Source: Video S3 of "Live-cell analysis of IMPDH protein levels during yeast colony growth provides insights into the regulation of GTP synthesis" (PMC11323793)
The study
The authors film budding yeast (Saccharomyces cerevisiae) held in a monolayer in a constant-flow microfluidic chamber (CellASIC) at 30°C, and follow the level of Imd2, an isoform of IMPDH, the enzyme for the first dedicated step of GTP synthesis.

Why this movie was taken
It shows strain KES002 perfused with synthetic complete medium plus 1.5 µg/mL mycophenolic acid (MPA), a specific IMPDH inhibitor that lowers GTP. Imd2-GFP, made from its own genomic locus, reports Imd2 protein. Nhp6A-TagRFP-T marks nuclei and is also used to help identify dead cells. The single panel appears to overlay DIC, GFP (green) and RFP (probably red, yellow where it overlaps green); the colour key is not stated. Single focal plane, 40× objective. In the paper's setup the medium inlet is on the right. Standard imaging was every 30 min for 50 h; no clock or scale bar is visible.

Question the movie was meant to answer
Does the Imd2-GFP signal change over time under MPA, when and in which cells, and how do cell number, cell appearance and RFP signal behave?

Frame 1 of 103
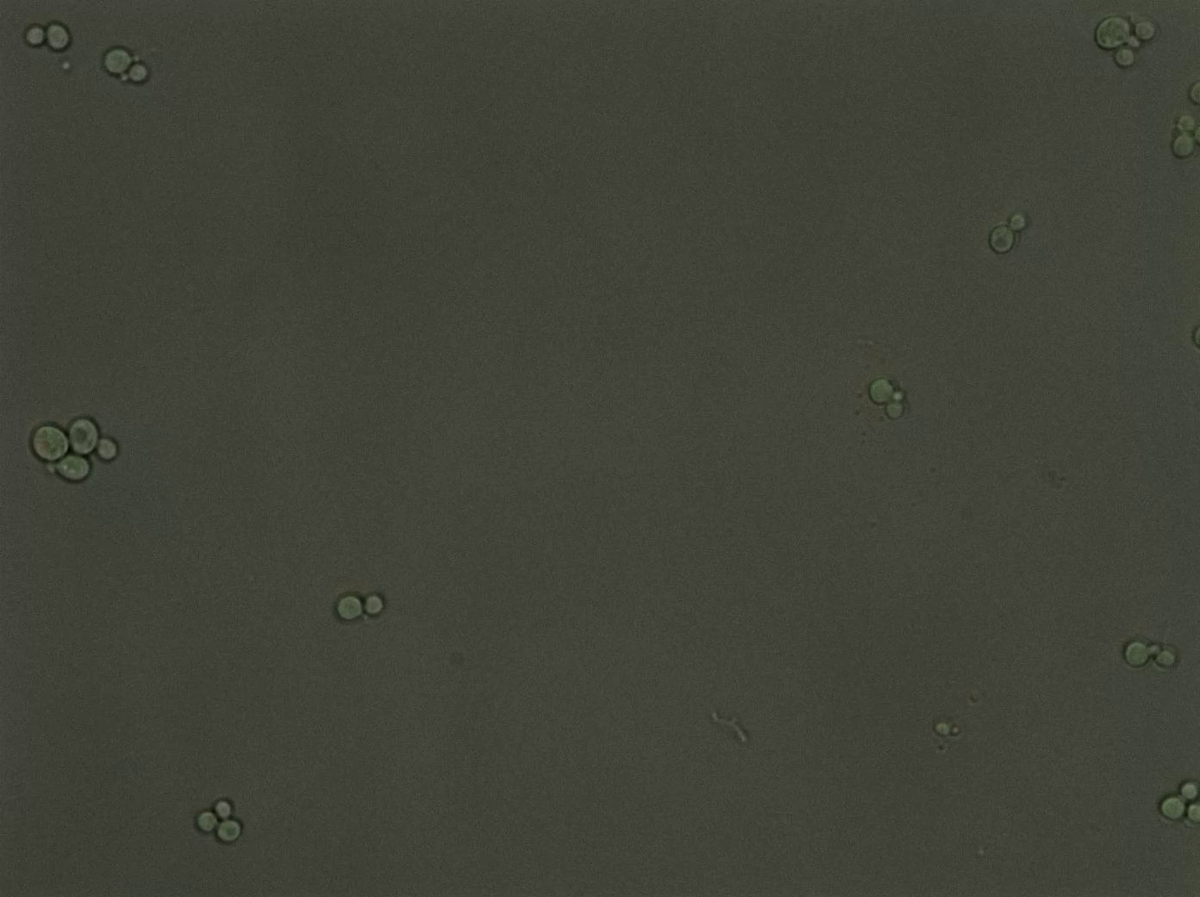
Budding yeast make GTP from IMP, and IMPDH catalyses the first dedicated step, oxidising IMP to XMP, which is then converted to GMP. From other work, Imd3 and Imd4 supply much of the enzyme in GTP-replete cells, while IMD2 is held low: with ample GTP, RNA polymerase II starts at upstream G sites and makes short transcripts that are terminated and degraded. When GTP falls, initiation shifts to a downstream A, giving productive mRNA for Imd2, an isoform relatively resistant to MPA. The experiment therefore asks whether blocking IMPDH triggers this feedback in every cell, how quickly, and whether it restores enough GTP for RNA synthesis and growth.

At the start, the chamber holds about a dozen well-separated groups, mostly mother–bud pairs and clusters of up to four cells. The budded shapes show that these cells had entered division cycles, but not yet whether they are still advancing under MPA. Imd2-GFP is at most faint and fairly even among cells, consistent with little accumulated protein, though cell contrast in the DIC overlay could account for part of it. Nhp6A-TagRFP-T does not clearly resolve nuclei, so viability cannot be judged from it. Larger cells in one cluster show that the starting population is uneven.

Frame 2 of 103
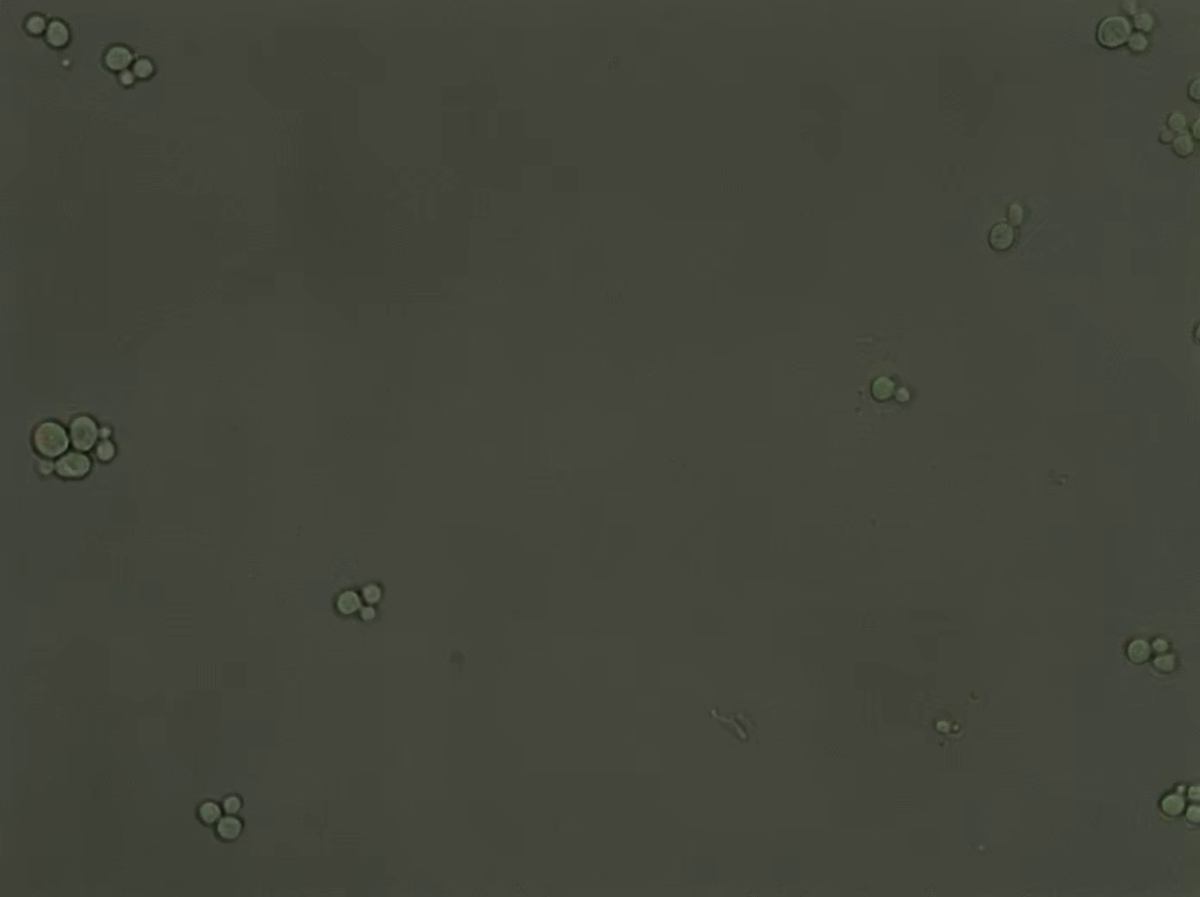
The cells are still growing and budding, so any early drop in GTP has not yet stopped the cycle. In the central-left pair, a barely visible bud beside the mother has swollen into a distinct small bud. In the large-cell cluster, the bud on the lowest cell has enlarged and another has appeared beside the upper cell. Small buds also enlarge in one of the upper-left groups, while the three-cell group at the lower left changes little, so the cells are not in step.

Mothers barely change size while buds fill out, as expected when Cdc42-guided secretion directs new membrane and wall into the bud. That this continues over one interval, probably 30 min, suggests that existing GTP, RNA and ribosomes, or residual IMPDH activity, still sustain growth. Slow drug action is another possibility.

Imd2-GFP shows no convincing rise. Even if IMD2 transcription has switched, translation and GFP maturation would delay the signal.

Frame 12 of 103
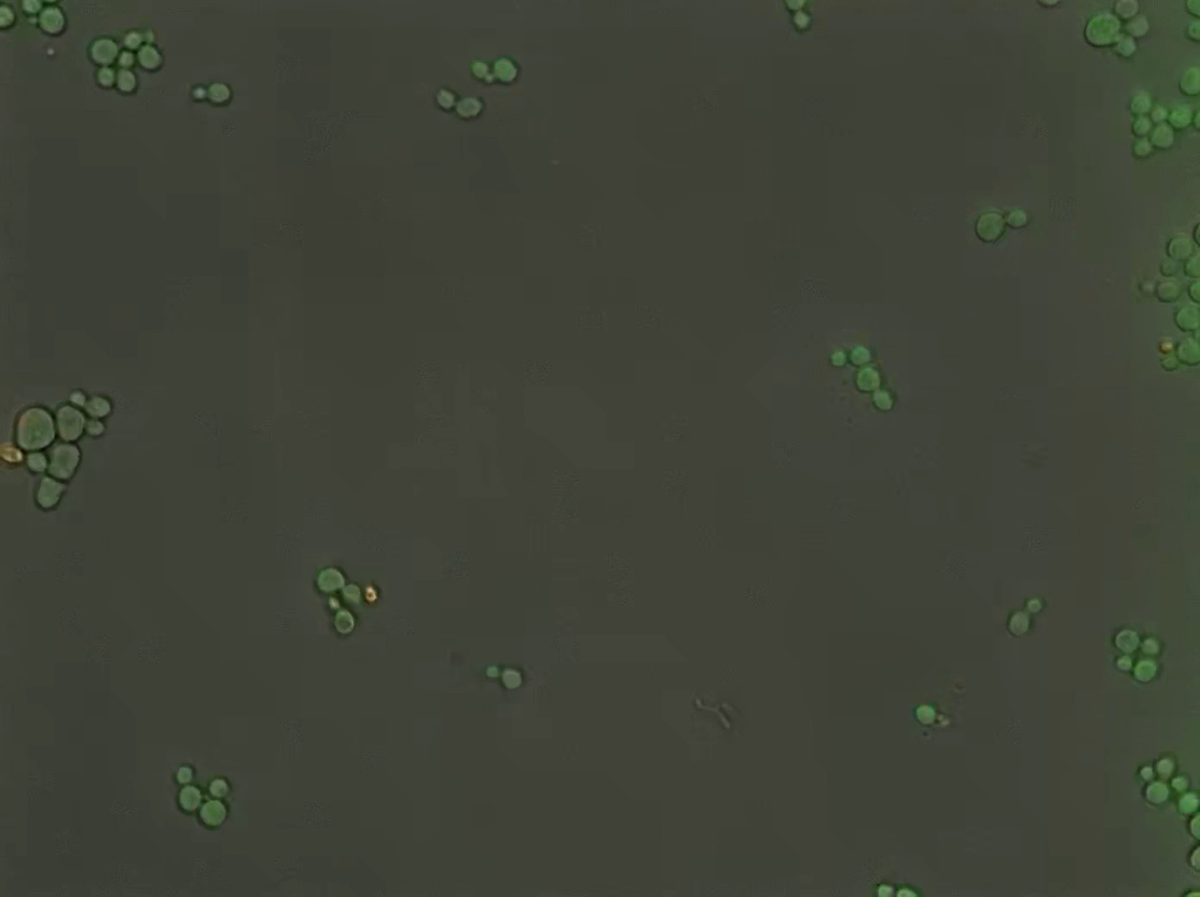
The yeast are now accumulating Imd2, the response expected if MPA has lowered GTP and shifted IMD2 initiation to the productive start site. Imd2-GFP stays at its starting level through frame 5, rises from frame 6 (probably 2.5 h in) and has roughly tripled above background in isolated cells by frame 9. Mothers and buds both brighten, so the response is not confined to one cell-cycle stage. In the same authors' untreated and guanine-fed cells, isolated cells stay flat over these hours, which ties this early rise to MPA and not to time in the chamber. The lag probably combines drug entry, GTP depletion, translation and GFP maturation.

Cells toward the presumed inlet are brightest, while the large-cell cluster remains dim. Earlier MPA exposure there is possible, but haze from crowded cells at that edge exaggerates the difference.

Budding continues, so GTP synthesis or reserves still support growth; partly MPA-resistant Imd2 may be helping. Cell number is not a clean measure of division, because single pairs arrive and some cells leave groups, probably carried by flow.

Death starts just as Imd2 does. A daughter in the large-cell cluster, plump at frame 5, is a shrunken RFP-bright body at frame 6. In the central-left group two cells become hollow rings at frame 9 and RFP-bright within about an hour, and others there begin to follow. Most neighbours stay intact, so death is not general.

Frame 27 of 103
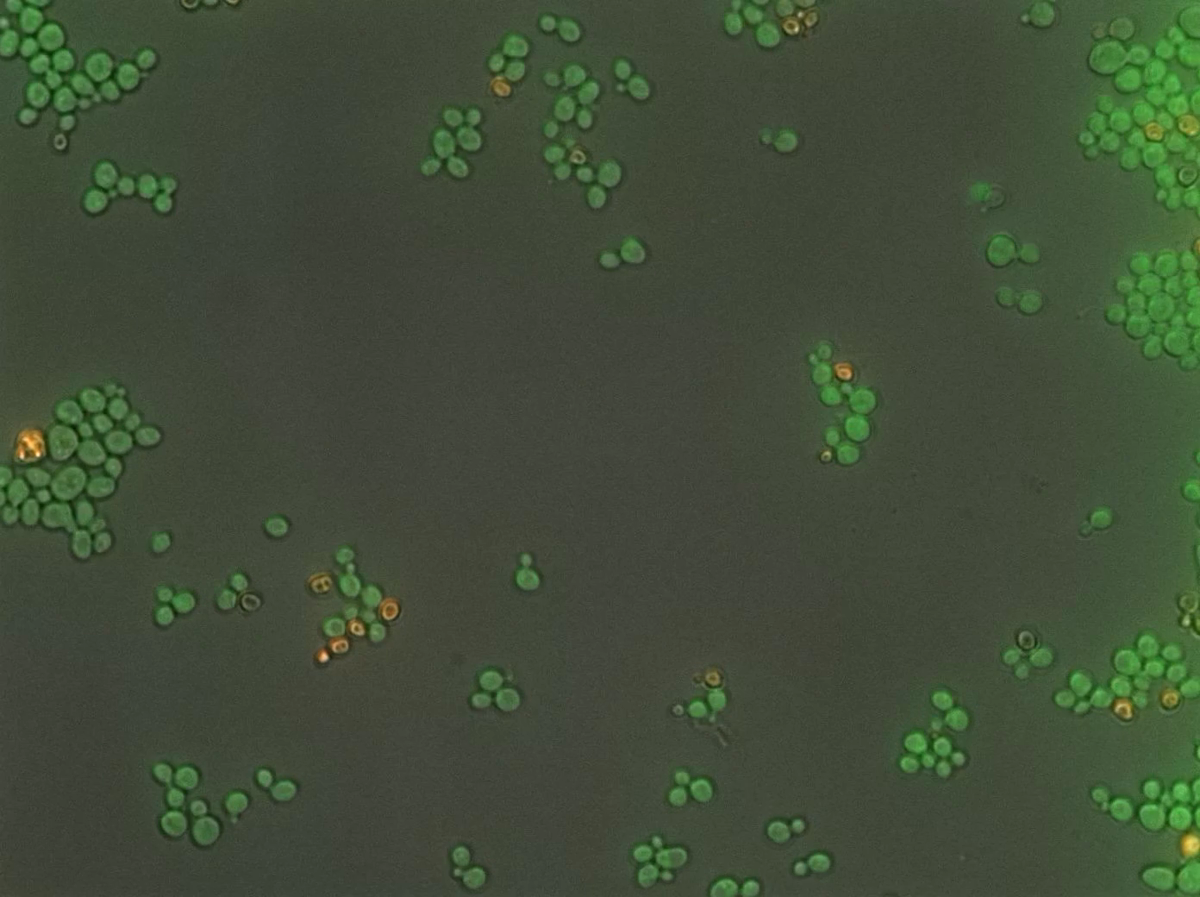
The surviving yeast complete and then hold the Imd2 response while still dividing. In isolated cells Imd2-GFP gains only about another third, levelling off by around frame 21 (probably 10 h); the further brightening of the groups is largely their shared haze. The signal now fills mothers and buds in nearly every intact cell, including the large-cell cluster, which remains comparatively dim. Isolated cells near the crowded inlet edge are dimmer than the group farther downstream, which weakens the idea that earlier MPA exposure sets brightness; haze and cell-to-cell variation probably matter more.

The four-cell group at the lower left has only a little more than doubled in 7.5 h, although departing daughters may hide some divisions. That is slow for yeast at 30°C and fits GTP-limited growth, with Imd2 probably supplying enough GTP to keep cells cycling.

Death is now more frequent but scattered. In the downstream group, one Imd2-positive cell first darkens and shrinks, then becomes RFP-bright throughout, while its neighbours keep budding. The largest cell of the large-cell cluster empties within one interval and is RFP-bright in the next, and deaths accumulate in the central-left group, perhaps reflecting shared lineage vulnerability. Untreated cells filmed the same way show no such bodies while sparse, so these deaths go with MPA. Inducing Imd2 therefore does not guarantee survival.

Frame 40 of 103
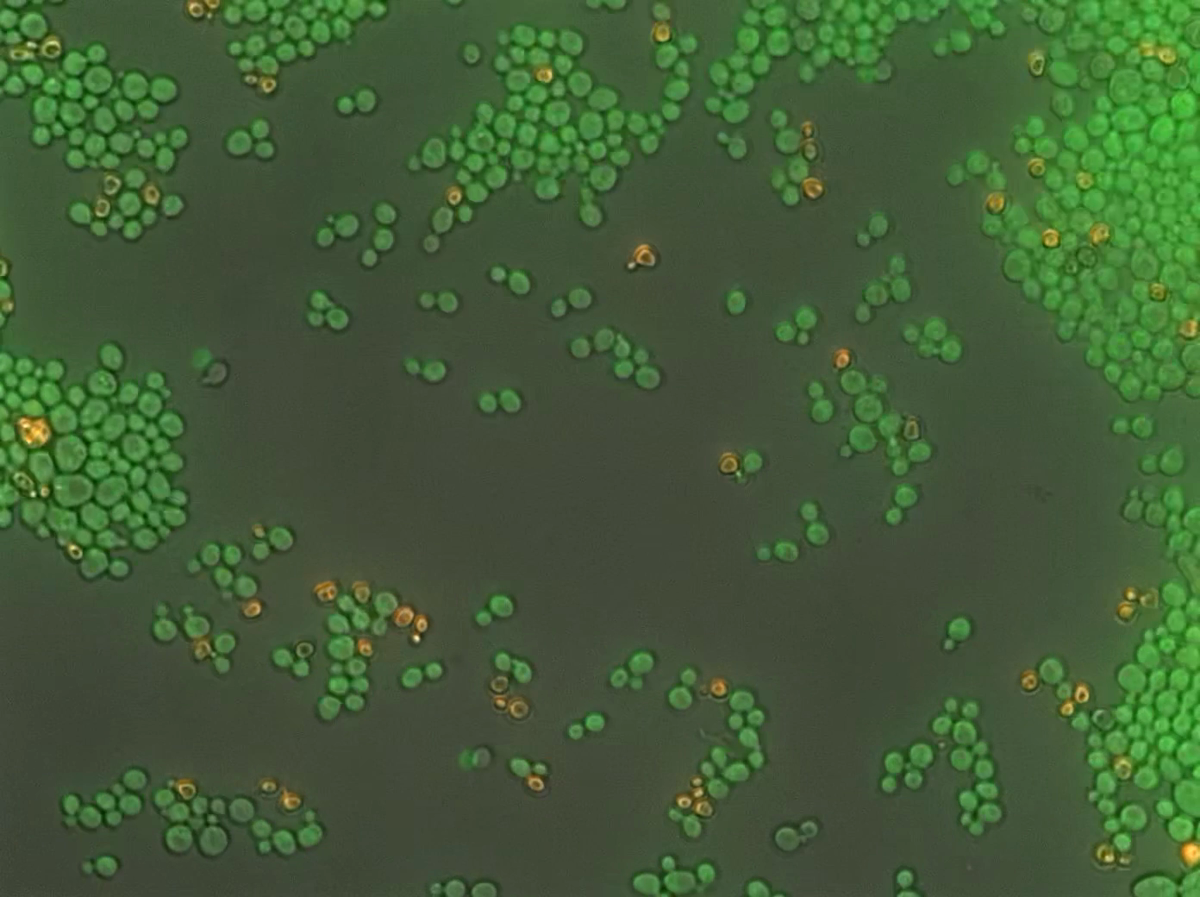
The population is now growing steadily with Imd2 kept on: over about 6.5 h, cells outside the haze change little in Imd2-GFP, while the colonies expand and those near the inlet merge. A near-constant level in dividing cells means that new synthesis must keep offsetting dilution into daughters. GTP has probably recovered enough for growth, but not enough to shut IMD2 off. The large-cell cluster roughly doubles and no longer looks clearly dim, though crowding haze contributes. Fusion of the two upper groups and newly arrived pairs make precise growth rates unreliable.

Deaths continue among budding neighbours, in an order now seen repeatedly: a cell loses Imd2-GFP and becomes a dark ring, then turns RFP-bright, within 30–60 min in the downstream group. GFP loss before RFP gain suggests leakage or degradation of cytosolic protein. Because the RFP signal fills the corpse, it may be autofluorescence or released marker rather than intact Nhp6A-labelled nuclei. The downstream group expands, then thins after more cells darken, so death and probable washout locally offset division.

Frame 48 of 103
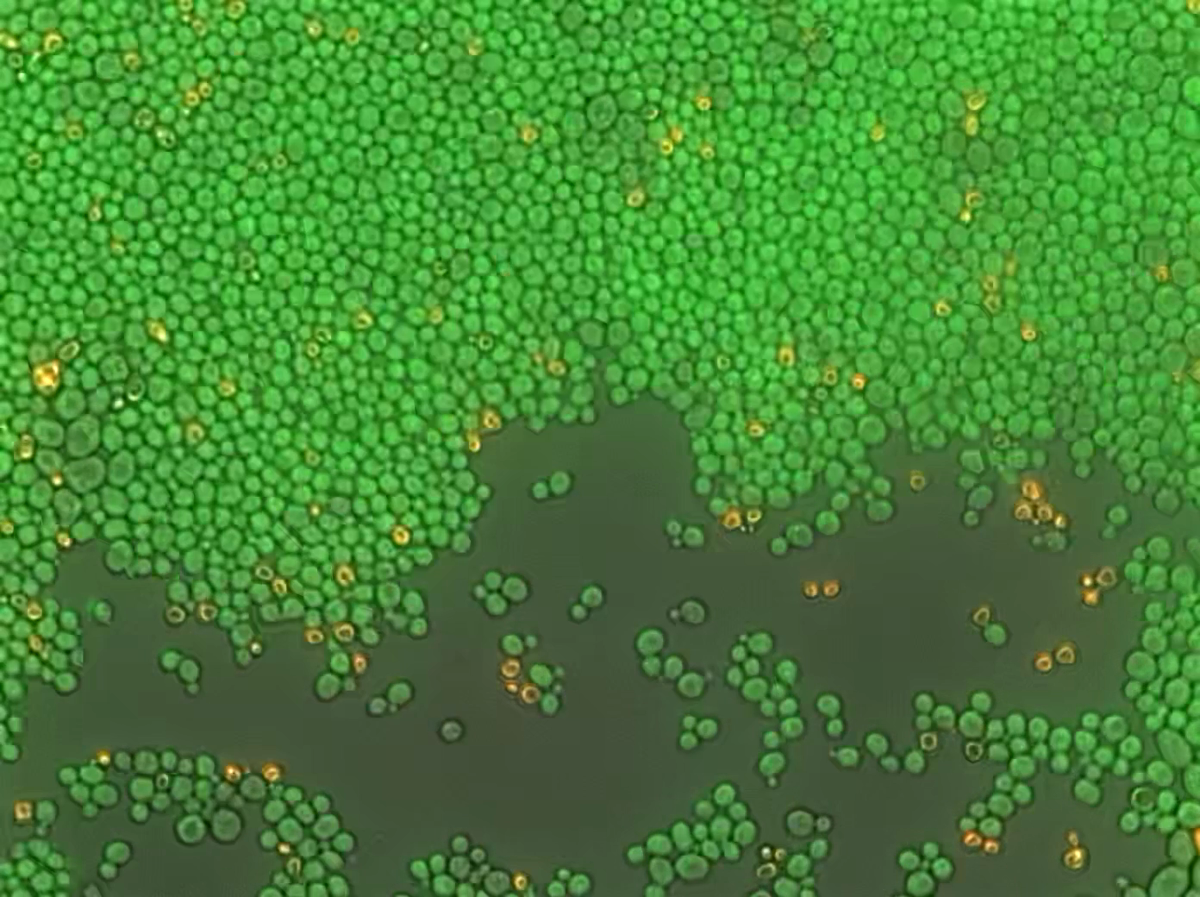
The yeast have gone from separate colonies to one confined, expanding sheet, while still holding Imd2 high. Over roughly 4 h the upper colonies join, sweep up the scattered pairs and then surround the large-cell cluster. Small groups ahead of the front gain far fewer cells, so local division alone cannot explain the advance. Growth within and beyond the field probably pushes cells inward, since those that cannot stack must shove their neighbours sideways; cells carried in by flow may add to it.

Imd2-GFP looks brighter in the sheet, but cells at its edge resemble isolated ones, so overlapping out-of-focus light explains much of this. There is no clear second induction; sustained expression still keeps pace with dilution by growth.

Death continues: in the large-cell cluster, new dark rings become RFP-bright within about an hour. Corpses stay lodged among living cells, which now greatly outnumber them, so MPA has slowed this population without stopping it.

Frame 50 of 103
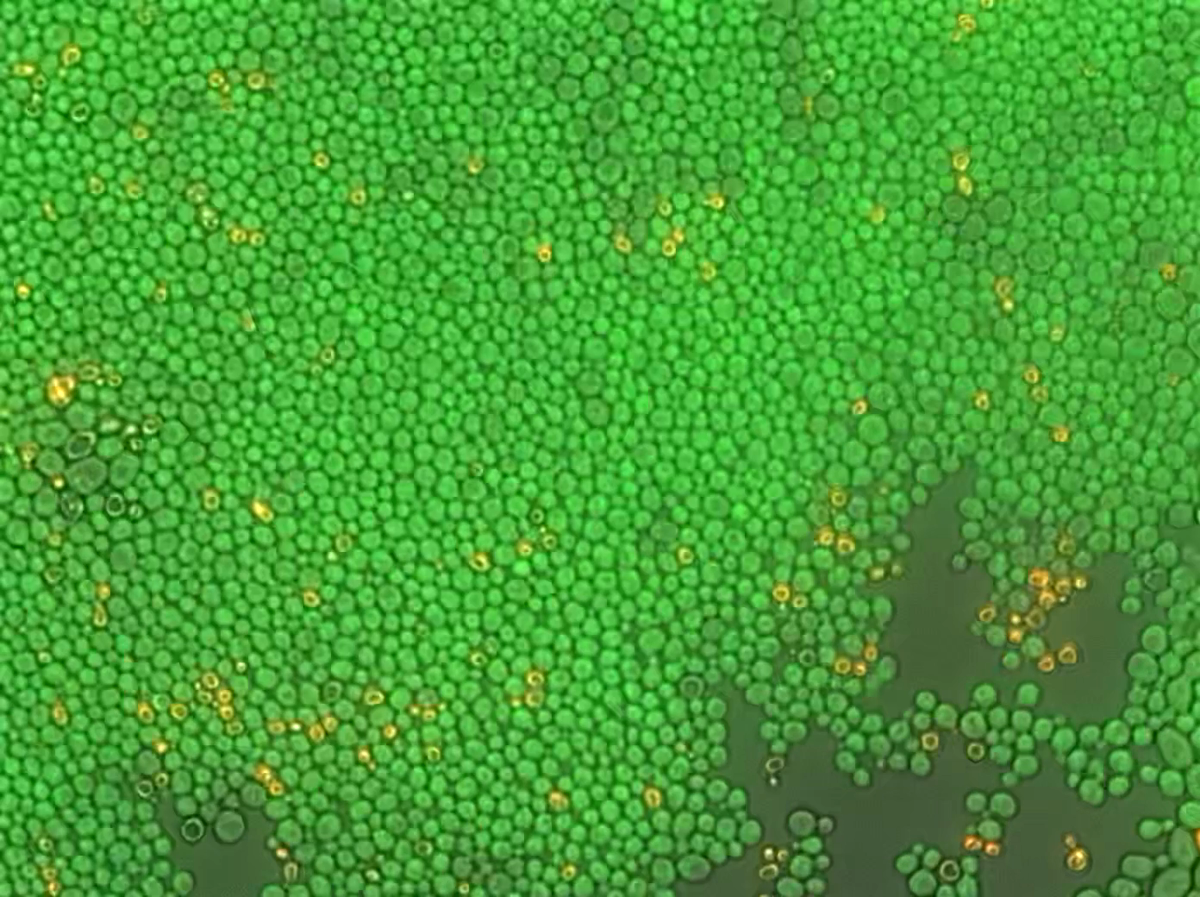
The living yeast are being driven across the chamber far faster than they divide. In about 1 h the sheet front moves more than ten cell diameters and engulfs the small groups ahead of it, while groups not yet reached, farther toward the inlet edge, gain few cells. That strengthens the case for pushing by growth beyond the field: where cells cannot stack, displacement adds up over the whole sheet. Flow or a sudden release of packed cells may contribute. Corpses of the central group scarcely move as the front arrives and closes round them, so the push has not yet been passed on to them; they may also be loosely held, which the movie does not show.

Imd2-GFP remains on across the sheet, and cells in the remaining gap look much as before, so there is no convincing second rise or shutdown.

In the large-cell cluster, several cells lose Imd2-GFP and become hollow rings, most not yet RFP-bright, which fits the earlier death sequence. A large cell at the lower left does the same. Large cells may be more vulnerable, perhaps through age or faulty division, but small cells die too.

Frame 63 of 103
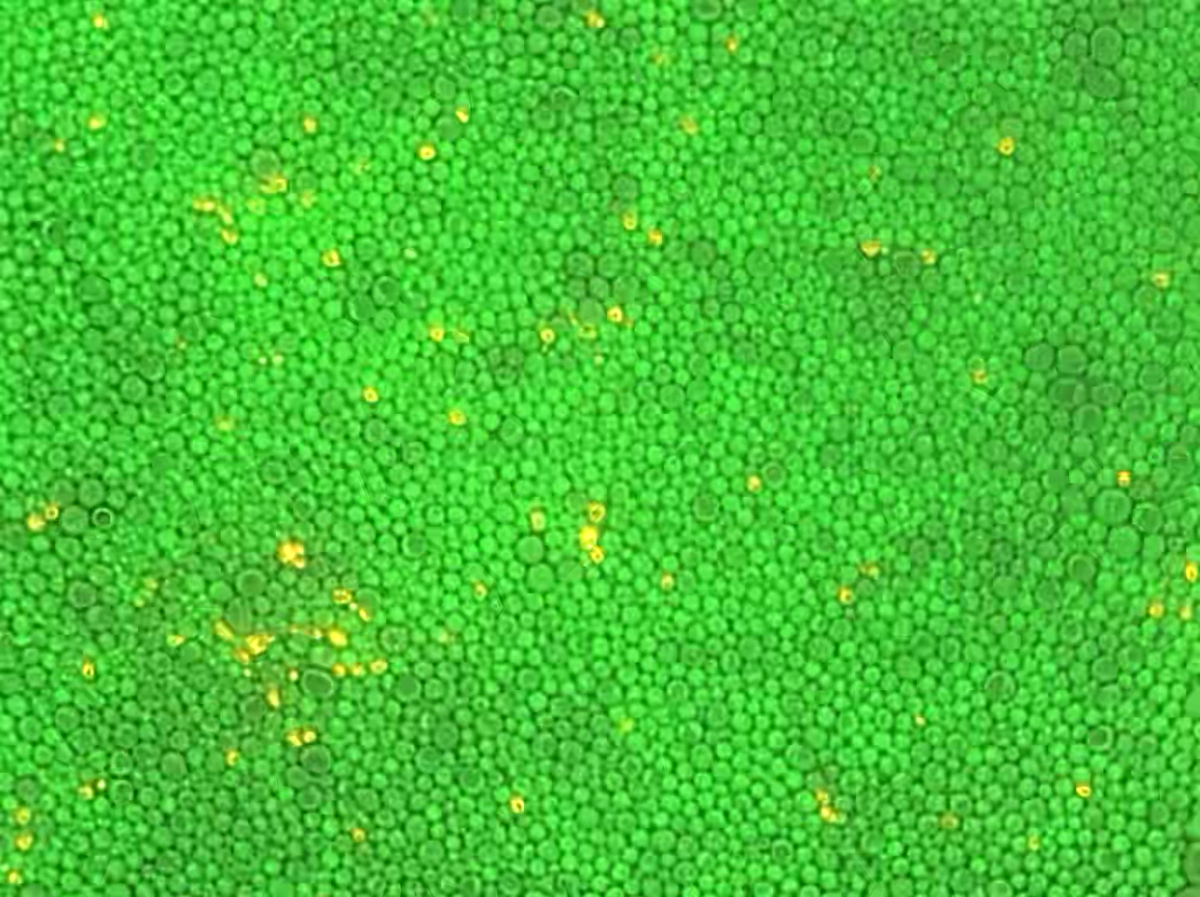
The yeast have filled the chamber and keep growing as a confluent sheet, exporting cells from the field instead of adding to a count within it. The last gap closes within about 1 h, and the sheet then creeps on for hours, with the large-cell corpse cluster carried toward the presumed inlet. Medium flow should push the other way, so growth pressure is the likelier driver. The central corpses are swept along with the living cells and leave the field.

Imd2-GFP stays on in nearly all intact small cells, so GTP has probably not recovered enough to shut IMD2 off. The sheet also keeps brightening, most toward mid-field, after no gap is left, so growing cell cover alone cannot explain it. That could be further Imd2 accumulation in crowded cells, or thicker packing and out-of-focus light. The same authors' second MPA movie brightens after filling too, whereas their guanine-fed sheet stays flat. Scattered large cells are dimmer, perhaps because a large vacuole excludes cytosolic Imd2, or because they are failing.

Hollow cells in the large-cell cluster become RFP-bright and deformed, supporting the earlier death sequence. Corpses are somewhat sparser across the sheet, as expected if growth and export outpace new deaths.

